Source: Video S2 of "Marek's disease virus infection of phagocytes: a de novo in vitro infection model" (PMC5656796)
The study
The authors grow chicken bone marrow cells for 4 days with CSF-1 to make macrophages, or with IL-4 and CSF-2 to make dendritic cells. They then co-culture them with sorted, CD45-negative chicken embryo fibroblasts carrying MDV, to test whether phagocytes can be infected in vitro. MDV is strictly cell-associated in culture, so infected fibroblasts serve as the inoculum.

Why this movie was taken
It is one of two time-lapse movies made to look at possible ways the virus reaches and moves between macrophages. Live macrophages were imaged by confocal microscopy from the day infected fibroblasts were added (about 1 fibroblast to 10 macrophages). The virus is a recombinant CVI988 vaccine strain with UL41 replaced by EGFP, driven by a murine promoter independently of viral gene expression. Green is EGFP; grey appears to be transmitted light. Single panel, one image every 10 s for about 10 min; clock at top left. Red scale bar, length not stated.

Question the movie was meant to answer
Where is the EGFP signal in and around the cells, how does it change over 10 min, and does this suggest a route of virus transmission?

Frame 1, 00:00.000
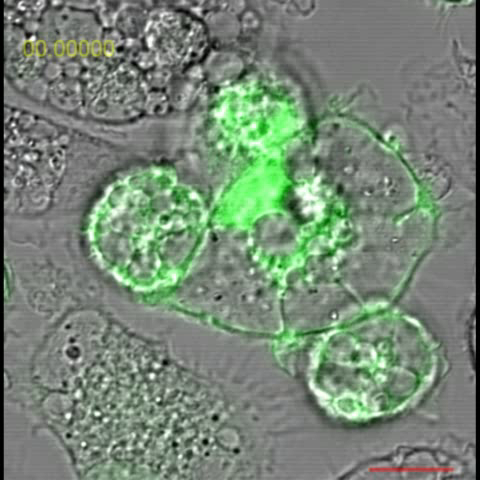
Chicken macrophages, grown from bone marrow with CSF-1, are professional phagocytes: they crawl, ruffle, engulf neighbours and debris, and store what they take up in vacuoles. MDV in culture passes only from cell to cell, so infected fibroblasts must deliver it by contact, by fusion or bridges, or by being eaten. EGFP here is a soluble protein made from the viral genome, not a virion tag. It reports cytoplasm where the reporter is expressed, or EGFP shared or swallowed, so it cannot show particles moving.

Already at time zero, a cluster of cells contains EGFP amid vacuole-rich neighbours. Most neighbours are nearly dark, but the large granular one carries a weak signal throughout its body, either low-level EGFP or autofluorescence, so only a rise above it would count as transfer. A central cell concentrates EGFP in a smooth body, perhaps its nucleus or organelle-poor cytoplasm, beside a granular region where vacuoles exclude it. Thin strands run outward to a rim around large dark spaces; these could be giant vacuoles in one stretched cell, or EGFP-negative cells embraced by its processes. Two rounded, vacuolated cells, also EGFP-positive, abut this rim, and another, brighter one adjoins the central body. Identity is uncertain without a macrophage marker. Close contact makes transfer plausible, but a single plane cannot show whether their cytoplasms are continuous.

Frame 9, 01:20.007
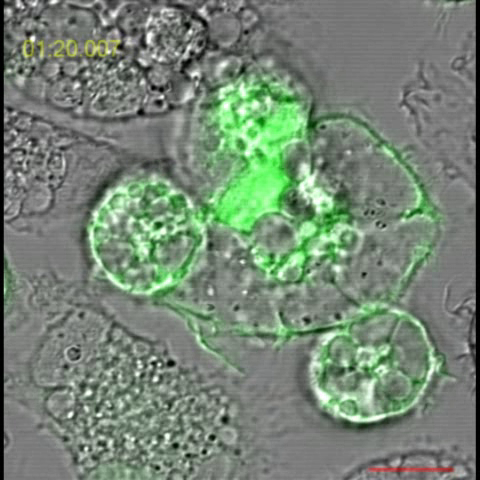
The central EGFP-positive cell is remodelling its edge within tens of seconds. From about 40 s it pushes a thin, branching fold out of the rim near the left rounded cell, toward the granular neighbour, while the small ruffle farther along the rim shrinks. Such speed suggests actin-driven ruffling; soluble EGFP simply fills the new protrusion. EGFP-negative cells nearby ruffle too, so infection need not cause it.

Inside, two thin strands crossed from the granular region to the lower rim at time zero, and they now part ways. The one meeting the middle of the rim loses its continuity by about 40 s, leaving a stub; the oblique one ending beside the lower rounded cell stays. Particles in the dark spaces change position from frame to frame, as if jiggling freely in fluid. Together these favour giant vacuoles separated by cytoplasmic strands over embraced neighbours, though the lost strand may have slipped out of focus instead of breaking. In macrophages, ruffles can close into macropinosomes, a possible source of such vacuoles, but no closure is seen. No dark neighbour gains EGFP, so transfer is not shown.

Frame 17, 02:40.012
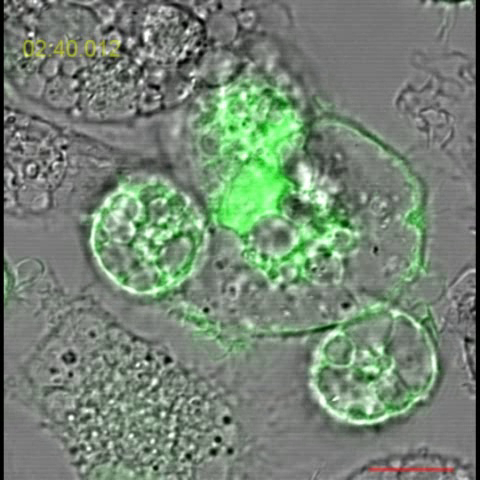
The central EGFP-positive cell is drawing in its thin cytoplasmic extensions while its edge keeps ruffling. The partition stub projecting inward from the outer rim shortens to a small knob, and the pointed corner beside it pulls in, leaving a smoother curve. The lower-rim stub flattens into the rim by about 01:40, while the oblique strand beside the lower rounded cell persists. With its neighbour strand still in view, focal drift alone explains the loss less well; it fits a strand that has broken or detached and recoiled under membrane and cortical tension, supporting fluid-filled vacuoles.

The fold near the left rounded cell first spreads from a branch into a triangular veil by about 02:10, then collapses into a short, lacy ruffle, so it was a transient sheet and not a lasting bridge to the granular neighbour. The smooth body's tip also withdraws from that rounded cell, separating EGFP-filled regions that had appeared to touch. The body stays broadly joined to the bright vacuolated region above, so these may be one cell or fused cells, but no fusion is seen. The granular neighbour's weak signal does not rise.

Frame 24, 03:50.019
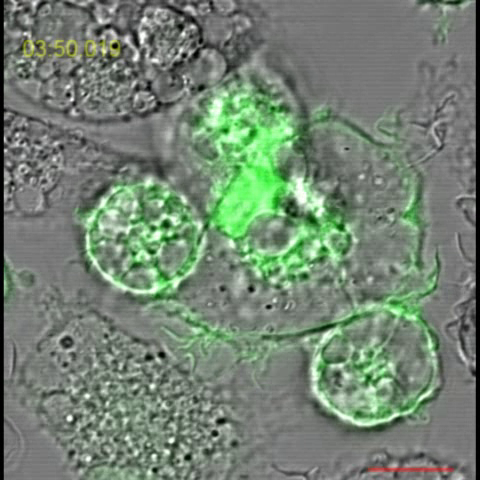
The central EGFP-positive cell has switched back to protrusion at its edge. The ruffle beside the left rounded cell, collapsed a minute ago, regrows along the lower rim into a fringe of hair-like processes facing the granular neighbour. The rim behind it hardly moves, so these are probably actin-driven folds and filopodia growing outward, not fibres left by retraction. A curved process also lengthens where the rim meets the lower rounded cell, though which cell owns it is unclear, and a small looped ruffle rises and persists near the bright vacuolated region. An EGFP-negative neighbour extends folds toward the rim too, so contacts can be probed from both sides.

Inside, the smooth body keeps its broad EGFP-filled neck to the vacuolated region, consistent with shared cytoplasm. Its tip again lies close to the left rounded cell, but a dark boundary still separates them. No neighbour clearly gains EGFP, so repeated touching has not yet become visible transfer.

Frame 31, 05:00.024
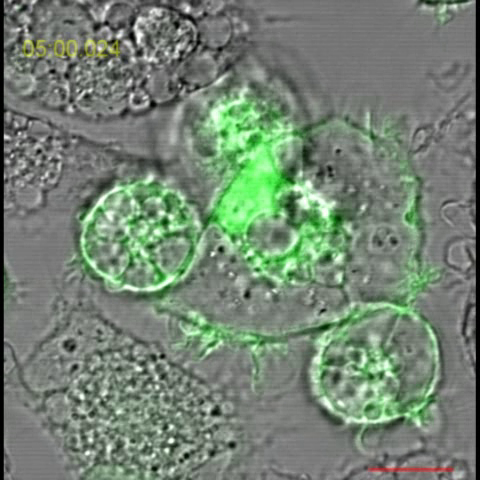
The EGFP-positive cells are reshaping their surface while their cytoplasm stays put. Along the lower rim, the hair-like fringe gathers into thicker, branched spikes, and one finger persists for most of a minute, filling with EGFP. At the far rim, the curved process meets a fold of an EGFP-negative neighbour tip to tip from about 04:10 to 04:40, then shortens into a bushy tuft as the two separate; the neighbour's fold stays dark. The lower rounded cell puts out its own ruffle and a hooked process, and the left rounded cell raises fine arcs toward the granular neighbour's corner. Probably actin is being rebuilt locally, folding membrane and bundling filopodia.

The smooth body's neck toward the bright vacuolated region narrows to a tapered tip, so the broad shared cytoplasm I inferred is less secure. Its sharp edge, small dark spots and dent against a round vacuole make a nucleus holding diffused EGFP more likely, though unproven.

The oblique strand from the granular region still meets the lower rim beside the lower rounded cell; the strand lost earlier has not returned, so breakage remains its likelier fate. The granular neighbour gains no clear EGFP.

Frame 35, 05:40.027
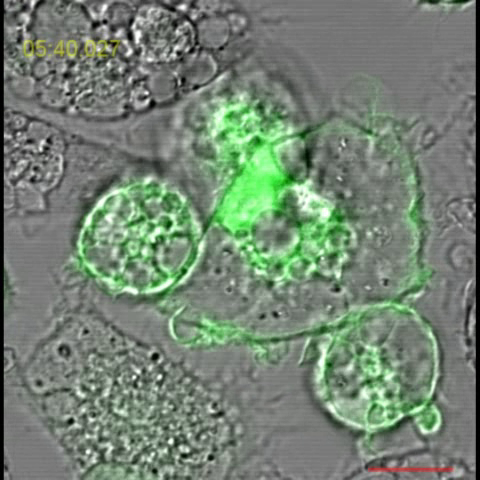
The EGFP-positive cells are turning spiky protrusions into sheets and rounded folds. On the central cell's lower rim, a small arc beside the left rounded cell opens within 10 s into a wide curved loop and persists, while the long finger bends and shortens into a lacy ruffle. A faint, thin veil rises from the upper rim as the far tuft shrinks. This probably reflects a shift from bundled to branched actin. Such loops can close into macropinosomes, but none is seen being internalised.

The lower rounded cell replaces its spiky tuft with a round bud that gains EGFP over about 20 s and stays at its surface. Its bright edge and paler interior suggest a curled fold or a protruding vacuole, though a bleb is possible. Release would create a parcel that neighbours could eat, but it does not detach.

The oblique strand to the lower rim remains, though faint, as a lasting partition would. The granular neighbour still gains no clear EGFP.

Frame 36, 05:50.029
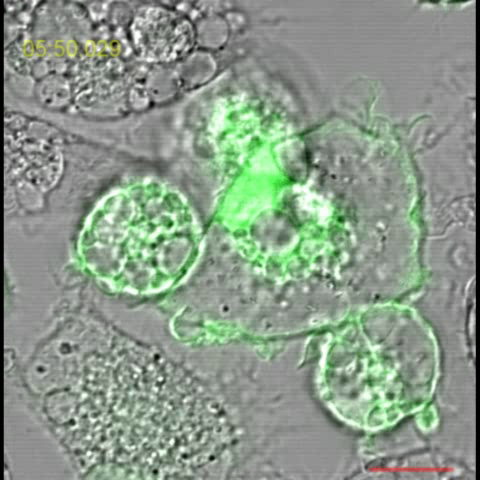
The fluid inside the central EGFP-positive cell's large dark spaces is the fastest-moving part of the system. Within these 10 s almost every particle there has changed position or focus, while the packed vacuoles of the granular region largely keep their arrangement. Scattered shifts with no common direction suggest Brownian motion in watery compartments rather than transport along microtubules, supporting the giant-vacuole reading. The particles carry no obvious EGFP, and nothing identifies them as virus.

At the surface, the upper rim's faint veil has given way to a more distinct, branched spike, and curved filaments now stand out at the adjacent corner, so the shift from spikes to sheets I described is not uniform. An EGFP-negative neighbour beyond the far rim now shows a thin process reaching toward it, probably a probing fold.

The loop beside the left rounded cell stays open, and the lower rounded cell's bud remains attached. Neither uptake nor release is seen, and no neighbour clearly gains EGFP.

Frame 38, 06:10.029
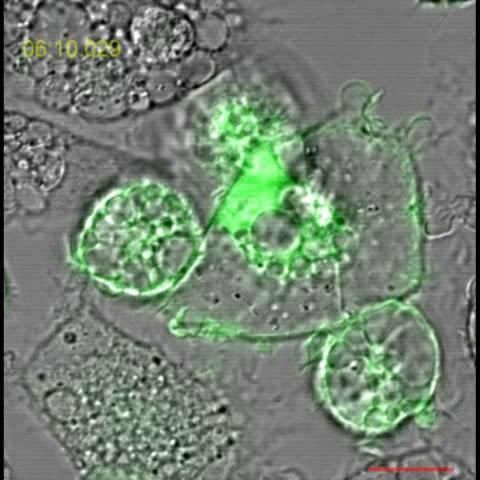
The central EGFP-positive cell is folding its ruffles back onto its surface. The loop beside the left rounded cell, still open at 06:00, narrows within the next 10 s into a compact knob on the lower rim. No new vesicle appears inside, so it probably flattened or folded down. A macropinosome closing outside this plane remains possible. Meanwhile, a fresh arched fold becomes distinct at the upper rim. A faint EGFP-containing fleck also appears in the gap beside the granular neighbour, with no visible link to the rim; a fold tip entering focus seems likelier than shed material, but this plane cannot decide.

The lower rounded cell's bud loses its round outline and becomes an irregular tuft against the surface. That favours a transient membrane fold over a protruding vacuole or a parcel about to be shed, though a shrinking bleb can look similar.

Inside the central cell, the strand to the lower rim is now straight and continuous, as expected of a cytoplasmic partition under tension between giant vacuoles. The EGFP-negative neighbour's process seems to meet the far rim, but it gains no clear EGFP: contact without visible transfer.

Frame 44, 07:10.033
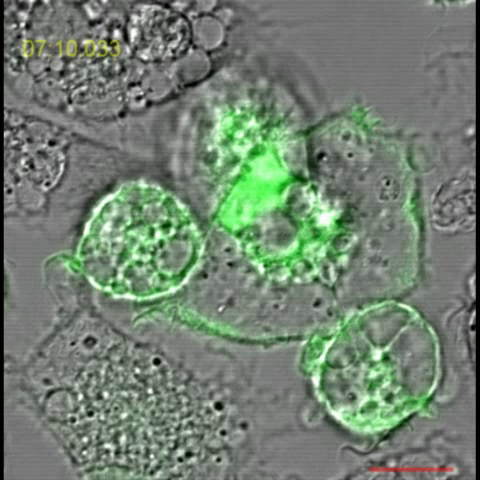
The left rounded cell renews its surface remodelling. It raised fine arcs around 04:10 to 04:50, and from about 06:20 it pushes a spike from its outer side, which by 07:10 has become an EGFP-filled base with a thin, curved fold reaching toward the granular neighbour's corner. Rounding has therefore not stopped its actin machinery, which argues against a dead or inert cell. Any contact is unresolved, and the neighbour gains no clear EGFP.

The central cell spreads its compact knob into a fringe sweeping beneath that rounded cell, while the upper-rim arches collapse into a short tuft. This reopening supports the knob being folded membrane, not a sealed macropinosome. The isolated fleck slides toward the rim and its EGFP fades by about 06:50, as a retracting fold leaving focus would; it is not seen entering the granular neighbour.

The lower rounded cell gathers an EGFP-filled cap at its pole away from the central cell, and its strands converge on a clear hub between large dark vacuoles. Cytoplasm may be displaced by the vacuoles, or the cell may be tilting through the plane.

Beyond the far rim, the EGFP-negative neighbour's process has folded into a compact ruffle clear of the rim, ending about a minute of apparent contact with no visible transfer.

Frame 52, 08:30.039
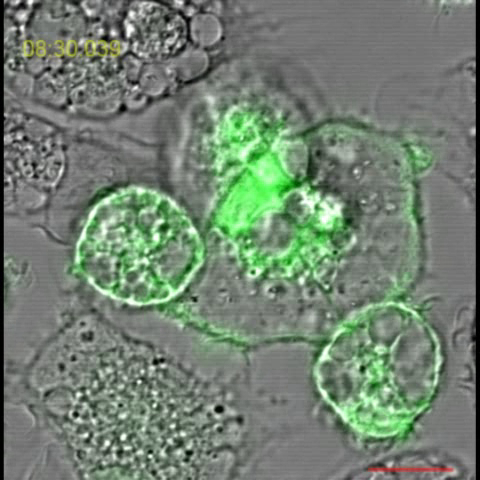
The EGFP-positive cells are exchanging old protrusions for new ones while their bodies hold their positions. The left rounded cell withdraws its curved fold, and the lower rounded cell's tuft beside the central cell shrinks away by about 08:00, leaving a smoother edge. The central cell's upper-rim tuft also collapses, but a rounded fold at the adjacent corner becomes filled with EGFP late in the interval. A fine filament appears at its lower rim in the last tens of seconds. Probably actin is being dismantled at some sites and rebuilt at others; the attached fold is not evidence of release.

Inside the lower rounded cell, the EGFP-filled cap at the pole away from the central cell thickens into a broad crescent as the cell tapers there. The change lasts longer than any ruffle, so cytoplasm is probably settling between the vacuoles and that pole, though a tilting cell could look similar.

The EGFP-negative cells probe too: a thin process now reaches the left rounded cell's outer side, while the ruffle beyond the far rim has flattened. The central cell's oblique strand still meets the lower rim, fading only at the end. No dark neighbour clearly gains EGFP, so these contacts still show opportunity, not transfer.

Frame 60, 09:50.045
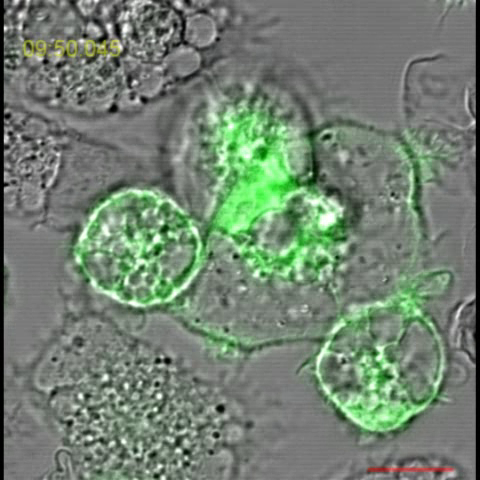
The EGFP-positive cells are rebuilding protrusions where they adjoin one another. At the junction of the central and lower rounded cells, a small tuft swells by about 09:00, then extends from 09:20 into an EGFP-containing, leaf-shaped loop, probably an actin-driven fold. Its owner is unclear, and it remains attached and open. The upper corner's rounded fold opens into a fringe of fine spikes, ruling out shedding there, while an EGFP-negative neighbour raises a long curved fold close by. Another neighbour's process withdraws from the left rounded cell.

Inside the lower rounded cell, the EGFP-filled cap keeps its place at the far pole, and a strand that had ended between vacuoles again spans to the rim, as it did at 07:10; a persistent partition moving through focus is likelier than a new one. The smooth body's neck broadens again and its sharp outline softens, so my nuclear reading is less secure; focal drift could also explain this.

Over nearly ten minutes, no dark neighbour clearly gains EGFP, and the granular neighbour's weak signal stays level. The movie shows active membranes and repeated opportunities for contact or uptake, but establishes no viral transmission route.

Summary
The EGFP-positive cells keep remodelling their surfaces while their bodies largely stay put. EGFP fills thin cytoplasm around vacuoles and enters each new protrusion, so it reveals fast, probably actin-driven, folding. The central cell's lower rim spreads a branched fold into a veil and collapses it by 02:40, grows a hair-like fringe by 03:50, opens a loop by 05:40 and folds it down by 06:10. Its upper rim cycles similarly, ending in fine spikes at 09:50. The rounded cells are active too: the left one raises fine arcs around 04:10 to 04:50 and a curved fold at 07:10, and the lower one forms a bud at 05:40 that becomes a tuft. The slowest change is inside the lower cell, where an EGFP-filled cap gathers at the pole away from the central cell, its signal roughly doubling from 04:40 to 08:40.

Inside the central cell, particles jiggle in large dark spaces, probably giant vacuoles crossed by cytoplasmic strands. Of two strands to the lower rim, one is lost in the first two minutes and does not return; the oblique one lasts throughout. The smooth bright body could be nucleus or organelle-poor cytoplasm.

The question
Partly. EGFP occupies cytoplasm between vacuoles, rims and surface folds (00:00, 03:50, 09:50), which favours cytosolic EGFP. In the paper's companion movie, by contrast, otherwise dim cells hold bright EGFP bodies moving inside vacuoles, as swallowed material would. The route of transmission is not answered. Folds repeatedly meet or approach EGFP-negative neighbours (04:10 to 04:40, 05:50 to 06:50), yet none gains signal, and the granular neighbour's weak signal stays level. No fusion, stable bridge, engulfment or definite release is seen; the 05:40 bud stays attached, and a fleck isolated in this plane at 06:10 slides back toward the rim and fades. MDV spread depends on actin, but work in chicken embryo skin cells argued against long cell extensions as a major route [PMC3428312], so these folds need not carry virus. With the same reporter virus, 11 to 38% of macrophages, depending on chicken line, were infected after a day's co-culture [PMC6409778]; ten minutes is probably too short to see new infection. EGFP does not mark virions, and without lineage markers the infected cells' identity is unproven.

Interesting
1. The central cell appears to contain giant fluid vacuoles with freely moving particles. They could arise from macropinocytosis or disturbed endosome maturation; in other cells, disturbed macropinosome traffic produces greatly enlarged vacuoles [PMC4329815]. EGFP-negative neighbours are vacuolated too, so infection need not be the cause. Moderately sure. Test with fluid-phase dextran, LAMP1 staining and z-stacks, comparing uninfected cultures.

2. Four EGFP-filled bodies lie together from the start, though other EGFP-positive cells reach the field margins. This could mean local spread, division of one infected cell, fusion, shared attraction or the choice of field. Test with differently labelled fibroblasts and macrophages, imaging over days, and photobleaching one cell to ask whether its neighbours lose EGFP.

3. The granular neighbour carries a weak signal through its whole body, about twice that of another vacuolated neighbour, with a slightly brighter patch at its edge. It does not rise in ten minutes. It could be weak expression, swallowed EGFP or autofluorescence. Low confidence. Test with spectral imaging of uninfected macrophages, z-stacks, and staining for a viral antigen such as pp38.

